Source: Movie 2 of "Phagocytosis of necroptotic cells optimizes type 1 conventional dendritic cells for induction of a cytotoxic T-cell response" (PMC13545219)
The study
The authors engineered mouse TC-1 lung carcinoma cells so that adding cumate switches on a gene meant to trigger one chosen form of regulated cell death, then compare how dendritic cells respond to the different kinds of dead tumor cells.

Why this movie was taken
It is part of validating the line built for apoptosis, TC-1-iBimS, in which cumate induces the BH3-only protein BimS. Here the cells are filmed with the pan-caspase inhibitor Q-VD-OPh (50 µM in the methods); cumate (800 µg/mL) is presumably also present, though the movie's short title does not say so. The single panel is an Incucyte live-imaging view: grey is transmitted light, and red is Cytotox Red Dye, which enters cells whose plasma membrane has become permeable. The printed clock runs from 0 h to 21 h, with frames about 1 h apart. Field 1.75 x 1.29 mm; scale bar 400 µm.

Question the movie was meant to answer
With caspases inhibited, what happens over time to the shape, number and dye uptake of TC-1-iBimS cells?

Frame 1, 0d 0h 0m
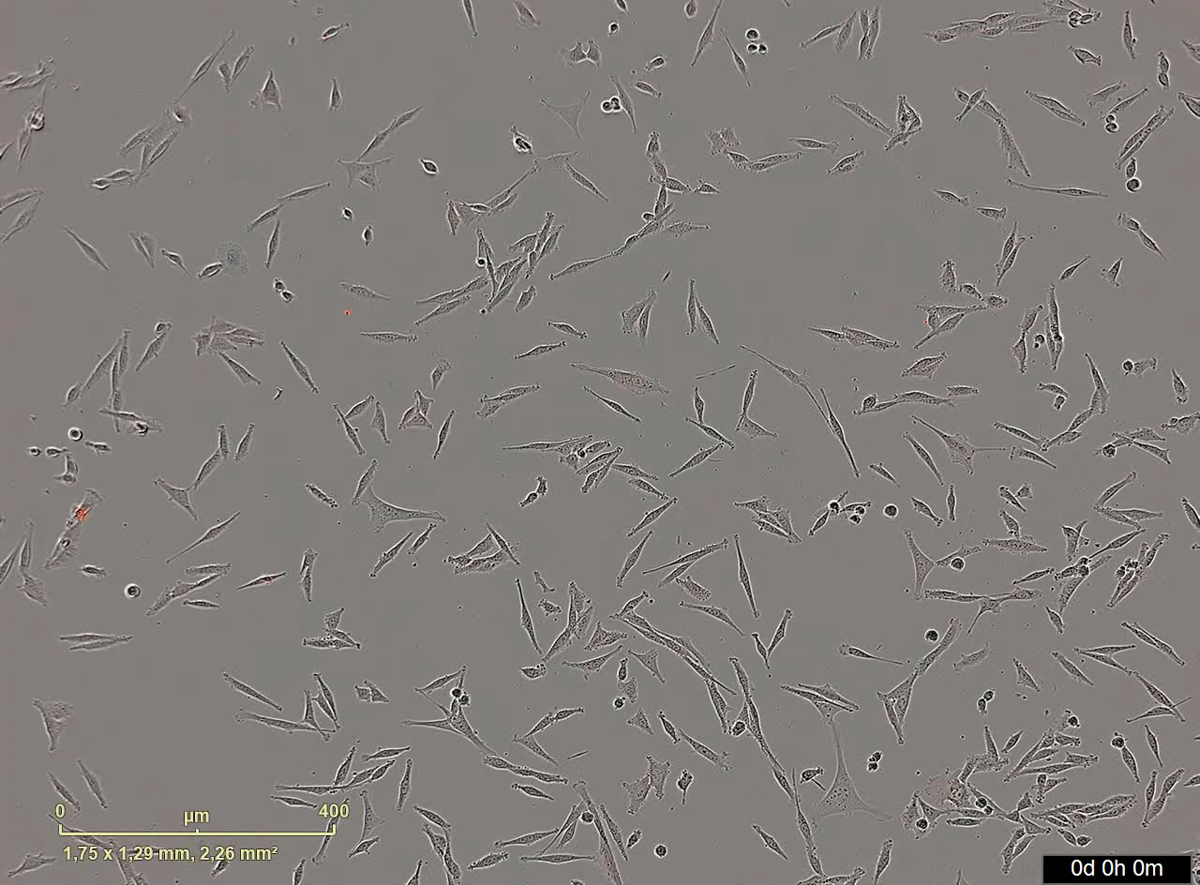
TC-1 carcinoma cells are adherent and proliferative, and here they carry a switch: cumate should make them produce BimS, a BH3-only protein. From other work, BimS occupies the pro-survival BCL-2 proteins and can engage BAX and BAK directly, so the outer mitochondrial membrane becomes permeable and cytochrome c escapes. Cytochrome c then assembles the apoptosome, which activates caspase-9 and in turn caspases-3 and -7, whose cleavage of cytoskeletal, nuclear and other substrates produces shrinkage, blebbing and fragmentation. Q-VD-OPh blocks these proteases but not the mitochondrial step upstream. The film therefore asks how much of the cells' fate depends on caspases: they might keep growing, or stop and decline slowly as their mitochondria fail.

At the start the population looks healthy and subconfluent. Most cells are spread as spindles or polygons with drawn-out, anchored ends, singly or in loose chains and clusters, leaving ample bare substrate for growth. A minority are round and refractile, some in pairs; these are probably mitotic or newly divided cells, with some poorly attached or dying ones among them. Cytotox dye marks only a few spots, so nearly all plasma membranes are intact. No BimS effect is evident, though a single frame cannot show whether mitochondria are already affected.

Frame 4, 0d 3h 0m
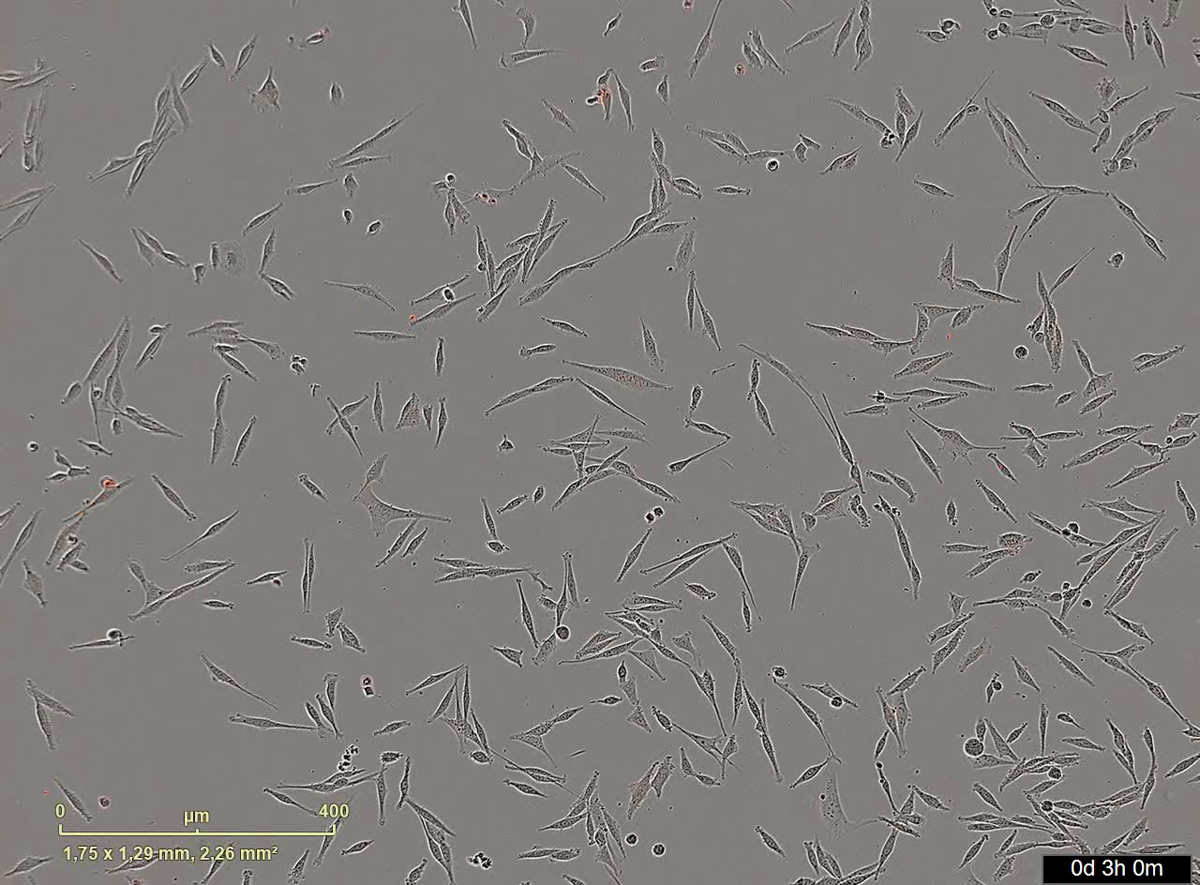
The TC-1 population is still behaving like a living, dividing culture. Most cells remain spread and anchored, and they elongate, change neighbours and crawl into bare substrate, which requires working actomyosin, adhesion and ATP supply. Several round cells are followed by closely paired cells and then by spread ones within an hour or two, as expected for mitosis and re-attachment. This supports the earlier reading that many round cells were dividing, and cell number appears to edge up slightly. One unusually large round cell in the crowded region stays round for at least an hour; it may be a large cell in a longer mitosis.

Death is sparse: a few rounded cells or small clumps newly take up Cytotox dye, and a few clusters of small round bodies could be dying cells, probably background loss. Either BimS has not yet accumulated enough, or mitochondrial damage has begun without visible consequences while caspases are blocked; these images cannot distinguish the two.

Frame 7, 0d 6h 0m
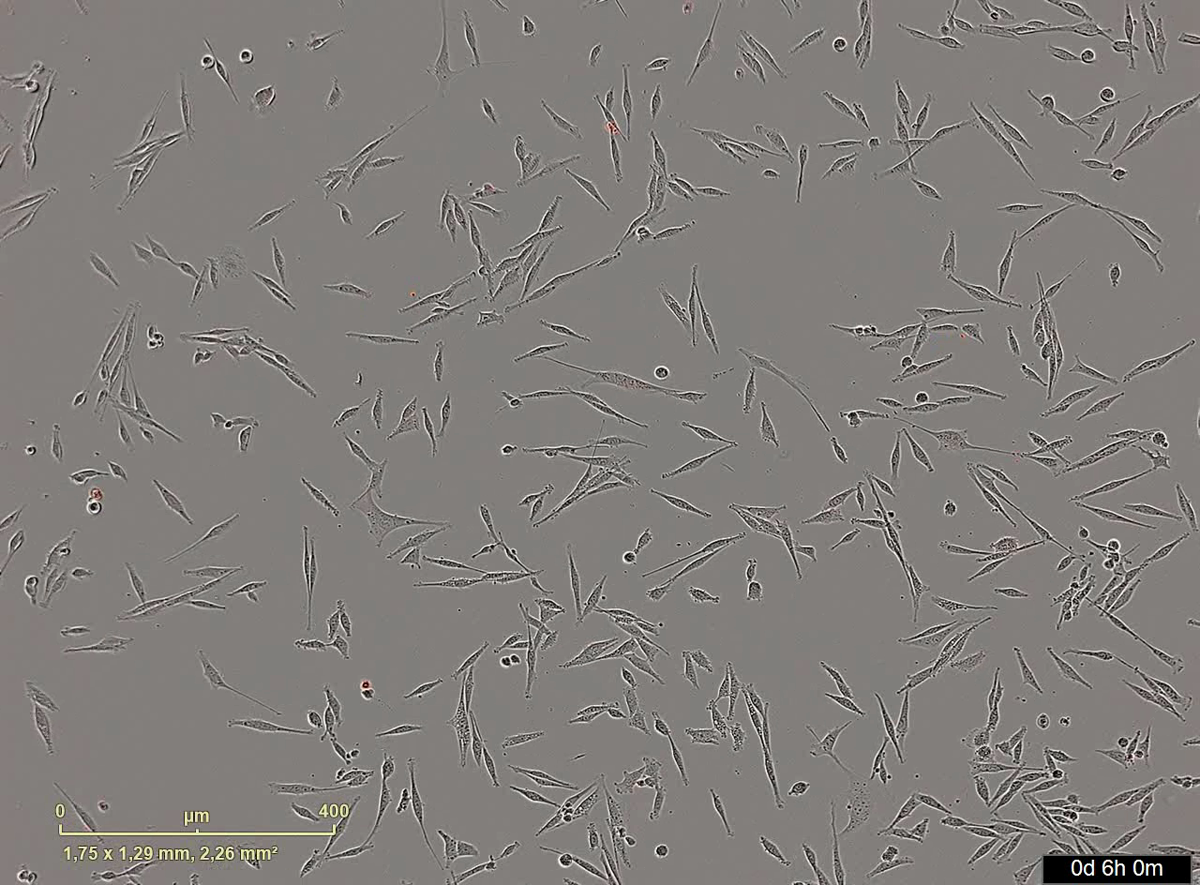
The TC-1 cells are still completing division and re-attaching, so any BimS made so far has not stopped the cell cycle or weakened adhesion across the population. In the crowded region, two round cells seen at 3 h had lobed or split by 4 h, and their daughters were flattening by 5-6 h. The unusually large round cell, about 25 µm across against roughly 17 µm for ordinary round cells, became lobed at 4 h, was two touching round bodies of similar size by 5 h and is now starting to spread. It had been a broad flat cell that drew in from 1 h, so a long mitosis, probably of a polyploid cell, fits well. Not every rounding resolves: one spread cell that rounded between 3 and 4 h is still a single sphere at 6 h.

Cytotox uptake stays confined to a few rounded cells and clumps, and no wave of blebbing or shrinkage appears. In a companion film of the same line without this inhibitor, dye-positive bodies are already about ten times as many by 6 h, which makes caspase block more likely than simple lack of BimS; in a second companion film, with a necroptosis inhibitor instead, death has barely begun by this hour, so late induction is still open. Division and crawling need ATP, but glycolysis could supply it for a time after outer-membrane permeabilization.

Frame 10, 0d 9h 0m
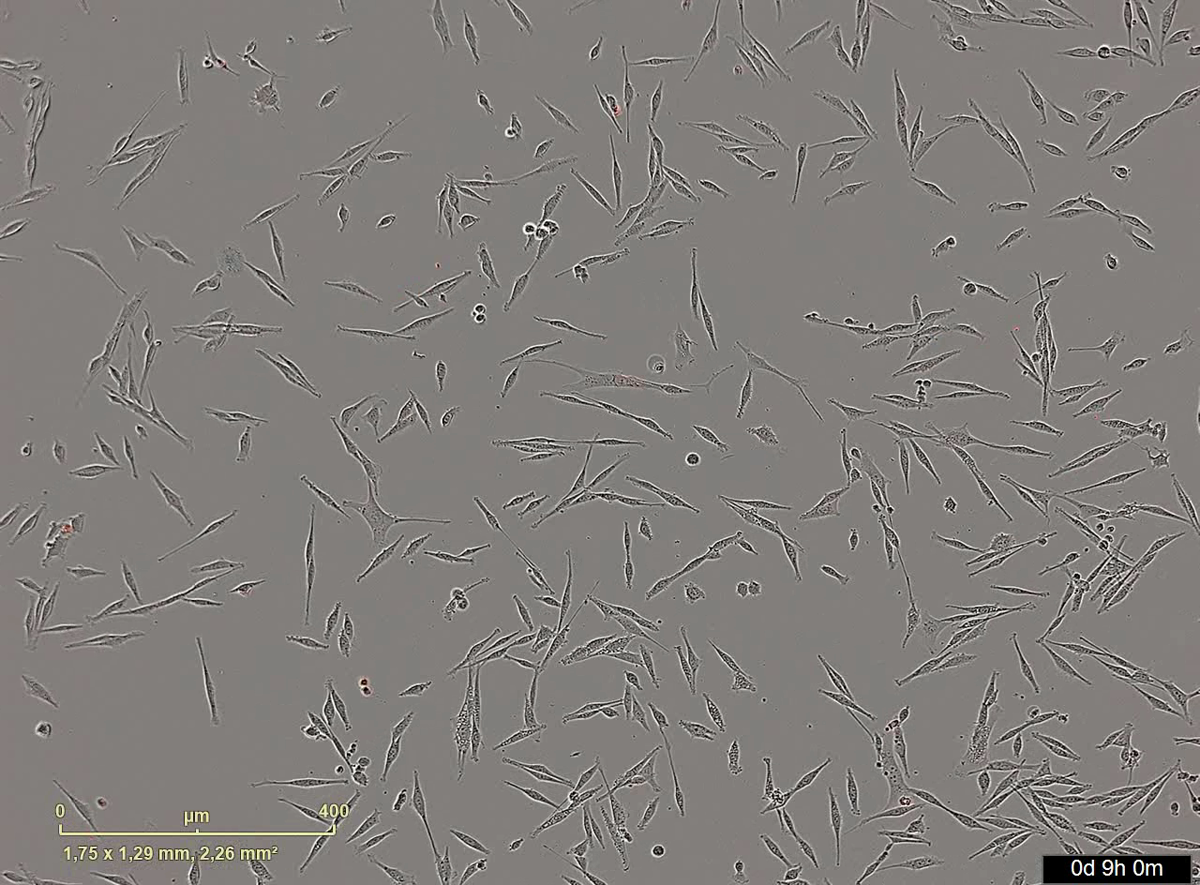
The TC-1 cells are still cycling nine hours into the film, so neither a mitotic block nor widespread loss of adhesion has set in. Round cells present at 8 h, lying apart from their neighbours, became doublets by 9 h, and most neighbours remain spindle-shaped and have shifted position. Within one clump of spindles, neighbouring cells that had rounded by 8 h are now four closely packed round bodies, most simply two adjacent mitoses that have each given a pair.

One cell is failing instead. It rounded at 4 h beside a large flat cell, never divided, and from 7-8 h a thin clear membrane has swollen away from its shrunken dark body, still without obvious Cytotox uptake; this looks like osmotic ballooning with the plasma membrane not yet open. Elsewhere dye uptake remains rare. A few cells near the crowded region became dye-positive from 7 h, and one marked body lies against or within a broad, spread cell. Faint signal over a few large flat cells has been there since the start and may be debris or autofluorescence, since they stay anchored.

In two companion films of this line without a caspase inhibitor, dye-positive bodies have clearly multiplied by 9 h. Their absence here fits caspase blockade better than late or weak induction, although this culture's BimS is not measured.

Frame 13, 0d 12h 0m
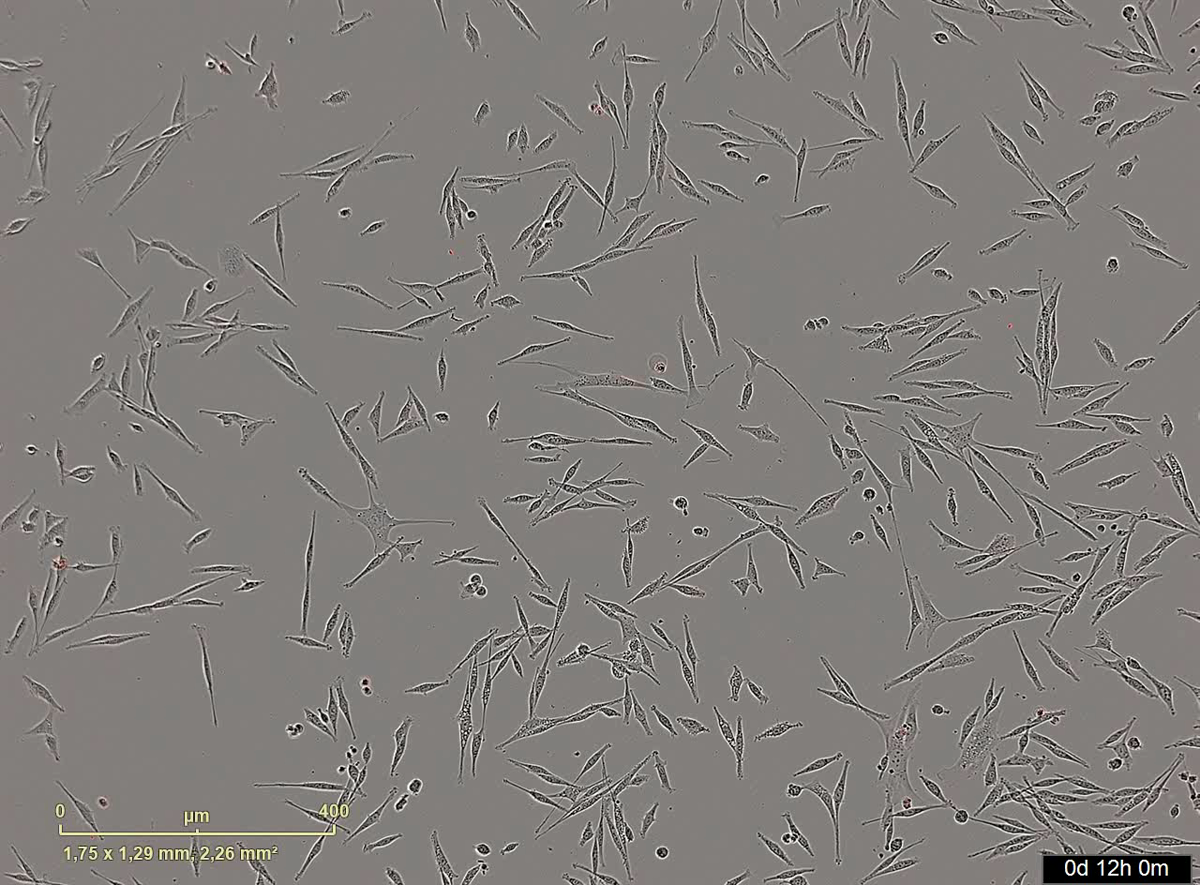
The TC-1 cells are still dividing and re-attaching at 12 h, so any BimS made has not halted the population. An isolated round cell at 9 h became a doublet by 10 h and was flattening by 11-12 h; another doublet flattened within an hour. Spread cells now cover about 32% of the field against 23% at the start, consistent with growth as well as spreading. Fresh round cells have appeared by 12 h; these could be entering mitosis or detaching, and their next few hours should distinguish the two. Two touching round cells beside a spread neighbour have failed to flatten since 7 h, perhaps after an abnormal division or early injury; they exclude the dye.

Membrane rupture remains rare. The cell that rounded at 4 h and ballooned from 7-8 h now takes up the first faint Cytotox dye, so its membrane opened hours after it swelled. Slow, necrotic-like permeabilization fits, but similar ballooned membranes also surround apoptotic remains in a companion film without the inhibitor, so the shape alone does not identify the pathway. The large flat cells with faint central signal stay anchored, favouring debris or autofluorescence. By this hour most cells in that companion film have fragmented and stained, so the survival here is most simply explained by caspase blockade, if induction was comparable.

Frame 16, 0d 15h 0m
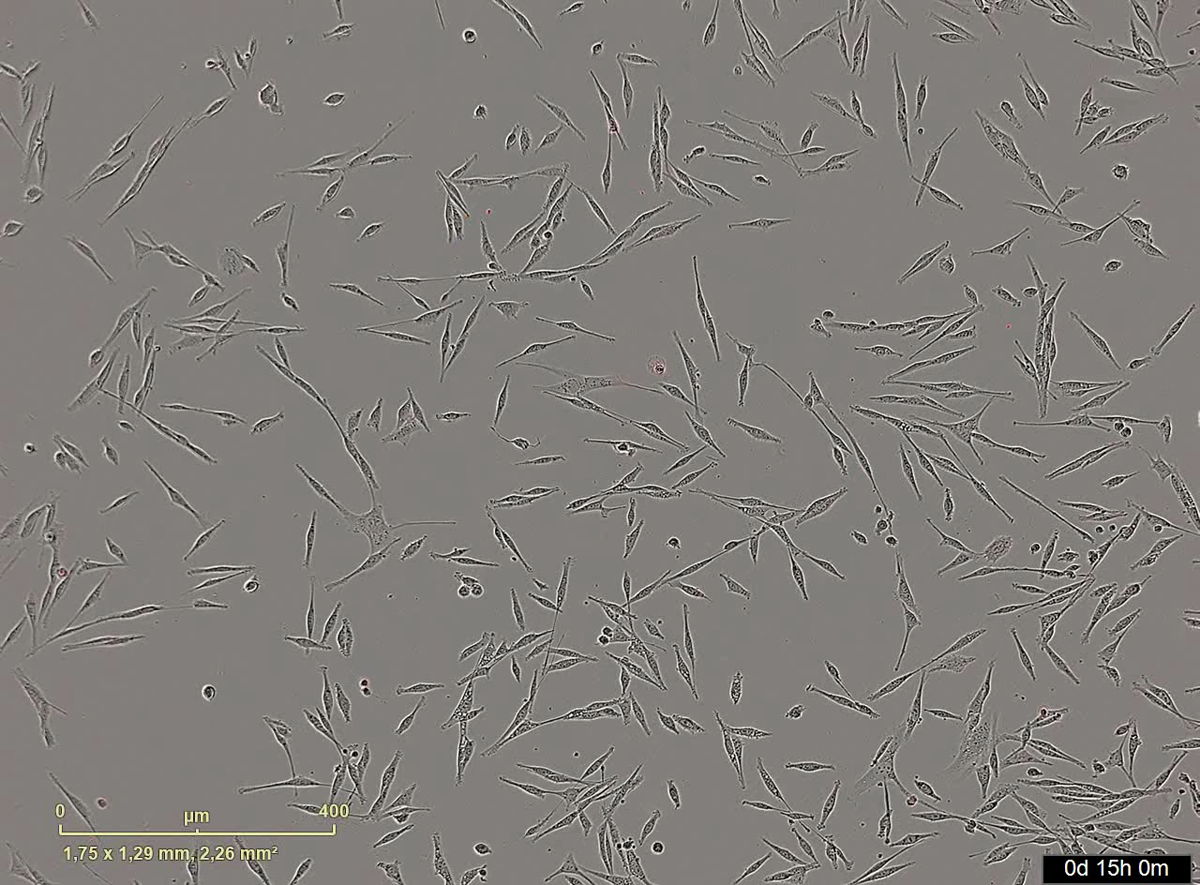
The TC-1 cells are still entering, completing and leaving mitosis at 15 h, so the death programme has not shut down the cycle. One isolated spindle stayed extended until 13 h, shortened by 14 h and was round by 15 h, which could be mitotic rounding or the loss of adhesion. In the crowded region, a round cell at 14 h became a doublet by 15 h. Of two neighbouring fresh round cells at 12 h, one became a doublet and then flattened, whereas the other has stayed round for three hours, perhaps from mitotic delay or poor attachment.

Scattered injury persists. The two unspread round cells still exclude Cytotox beside their spread neighbour, and the ballooned cell now stains more clearly, consistent with slow membrane failure. One small cell lying against a spindle has pinched into dark lobes since 14 h, resembling blebbing, without taking up dye. One large flat cell with faint signal has drawn in to a compact oval, so "stays anchored" no longer excludes damage there; another remains elongated and spread.

The population shows no general shrinkage or dye uptake, whereas most cells in the companion film without the inhibitor are fragmented and stained by this hour. Blocked caspases therefore explain the survival better than weak induction, though the few failing cells show that protection is incomplete or that some background death continues.

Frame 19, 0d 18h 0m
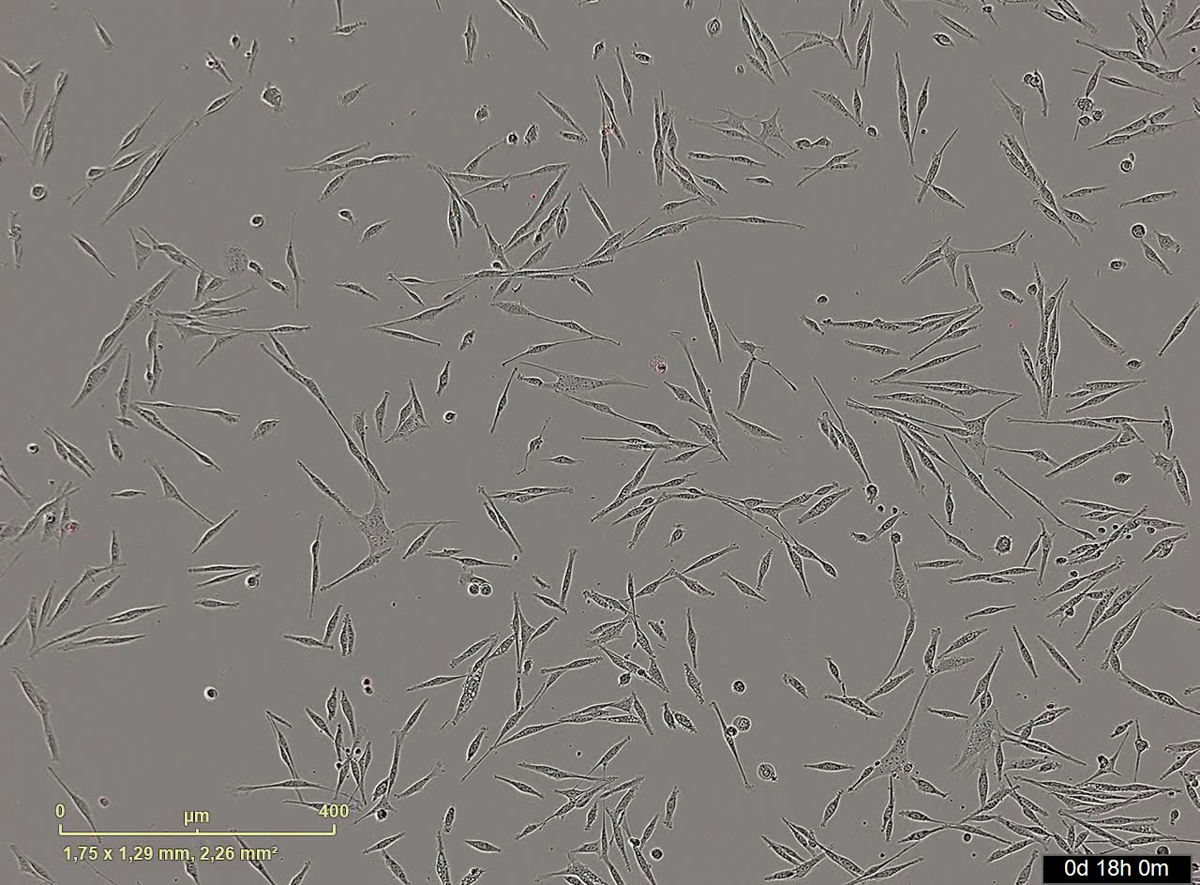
The TC-1 cells are still cycling and re-attaching at 18 h, but more of them now round up without dividing. In the crowded region, the 15 h doublet loosened at 16 h and was flat by 17 h, as a normal mitosis should. One compact cell spread again by 16 h without a visible doublet. By contrast, the isolated spindle that rounded by 15 h is still a single sphere three hours later, and the large flat cell that drew in at 15 h has become a round cell held by thin retraction fibres, with no brighter Cytotox signal. Rounding on this time scale is longer than the one to two hours seen for most divisions here, so mitotic arrest or failing adhesion is probable.

The clearest change is in one group of spindles, several of them filled with bright vacuoles by 15 h. By 16 h a touching pair of round cells lay on one spindle, and one of the pair now has a pale, swollen rim. A third cell nearby shortened, rounded at 17 h and by 18 h is a ballooned membrane around a shrunken body, still excluding dye; a fourth is a rough-surfaced sphere. In the old cluster, the two round cells remain round since 7 h, while their spread companion rounded briefly at 16-17 h and has re-spread.

The first ballooned cell remains stained without fragmenting. Adhesion and membranes thus hold in most cells, but a slow, dye-poor injury is appearing under caspase inhibition; swelling mitochondria or other organelles could cause the vacuoles, which this contrast cannot resolve.

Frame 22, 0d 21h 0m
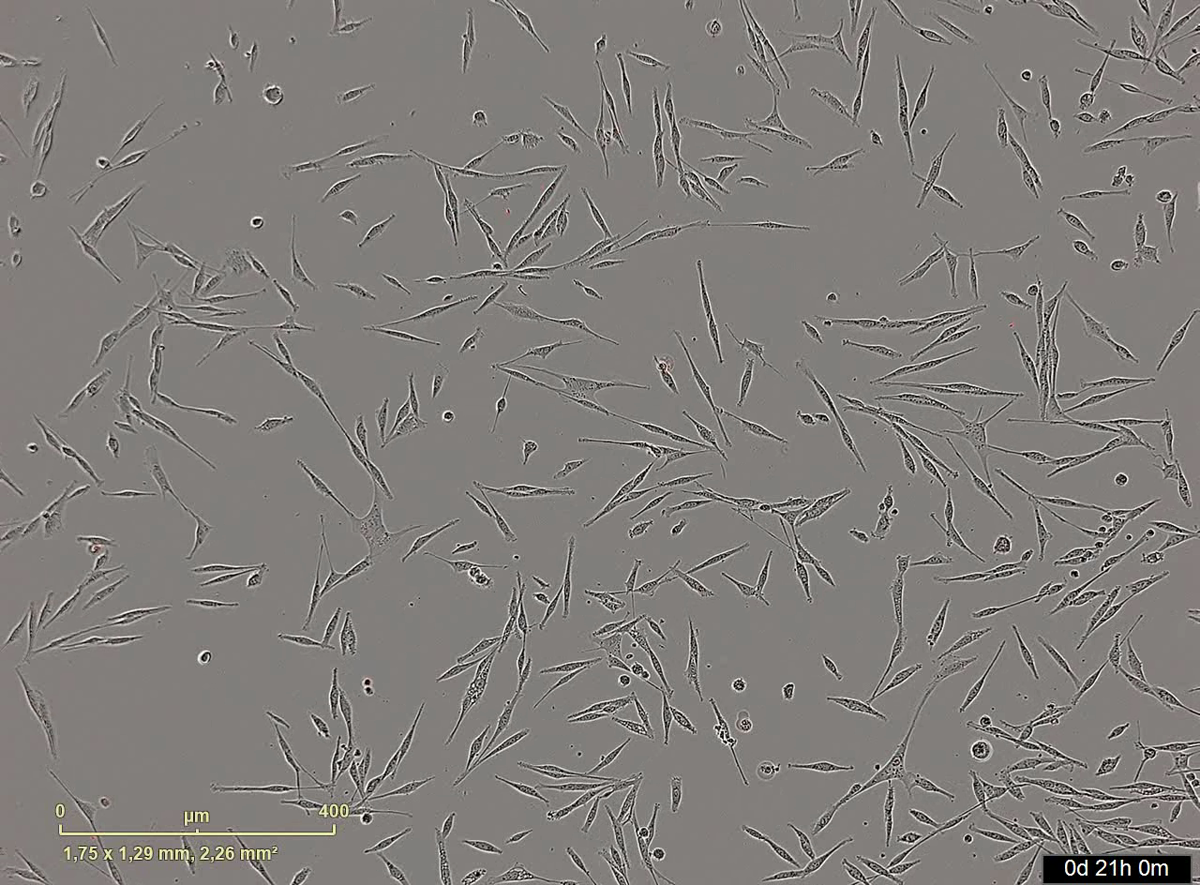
The TC-1 cells are still dividing at 21 h: beside long spindles a cell was round by 19 h and a doublet by 20 h. A very large, broadly spread cell held its thin sheet until 19 h, pulled in to a lobed form by 20 h and is now a sphere about 24 µm across without obvious Cytotox uptake. It formed from the two large round bodies that the first giant sphere gave at 5 h, which by 9 h had spread as one broad sheet or two tightly overlapped ones. Because that earlier rounding ended in re-spreading, a second polyploid mitosis about 18 h later is probable, perhaps after failed cytokinesis, though the film ends before it resolves.

Other cells are not recovering. Of the touching round pair, one has broken into a string of small lobed bodies since 20 h and the other has pushed out a pale bubble and taken up the first trace of dye. The neighbouring ballooned cell persists and still excludes dye. Several more remain round and undivided: the isolated one since 15 h, the once-flat one since about 16-17 h and the rough-surfaced one since 17 h. Another, round since about 14 h, has split into three ragged clumps, either a delayed multipolar division or fragmentation.

Still, most cells stay spread, and they cover about 30% of the field, as they have since 12 h; only a handful are dye-positive. Two companion films of the line without a caspase inhibitor end with widespread staining and fragmentation. Most BimS killing over 21 h is therefore caspase-dependent, if induction was the same, while a minority fails slowly and mitochondrial state stays unseen.

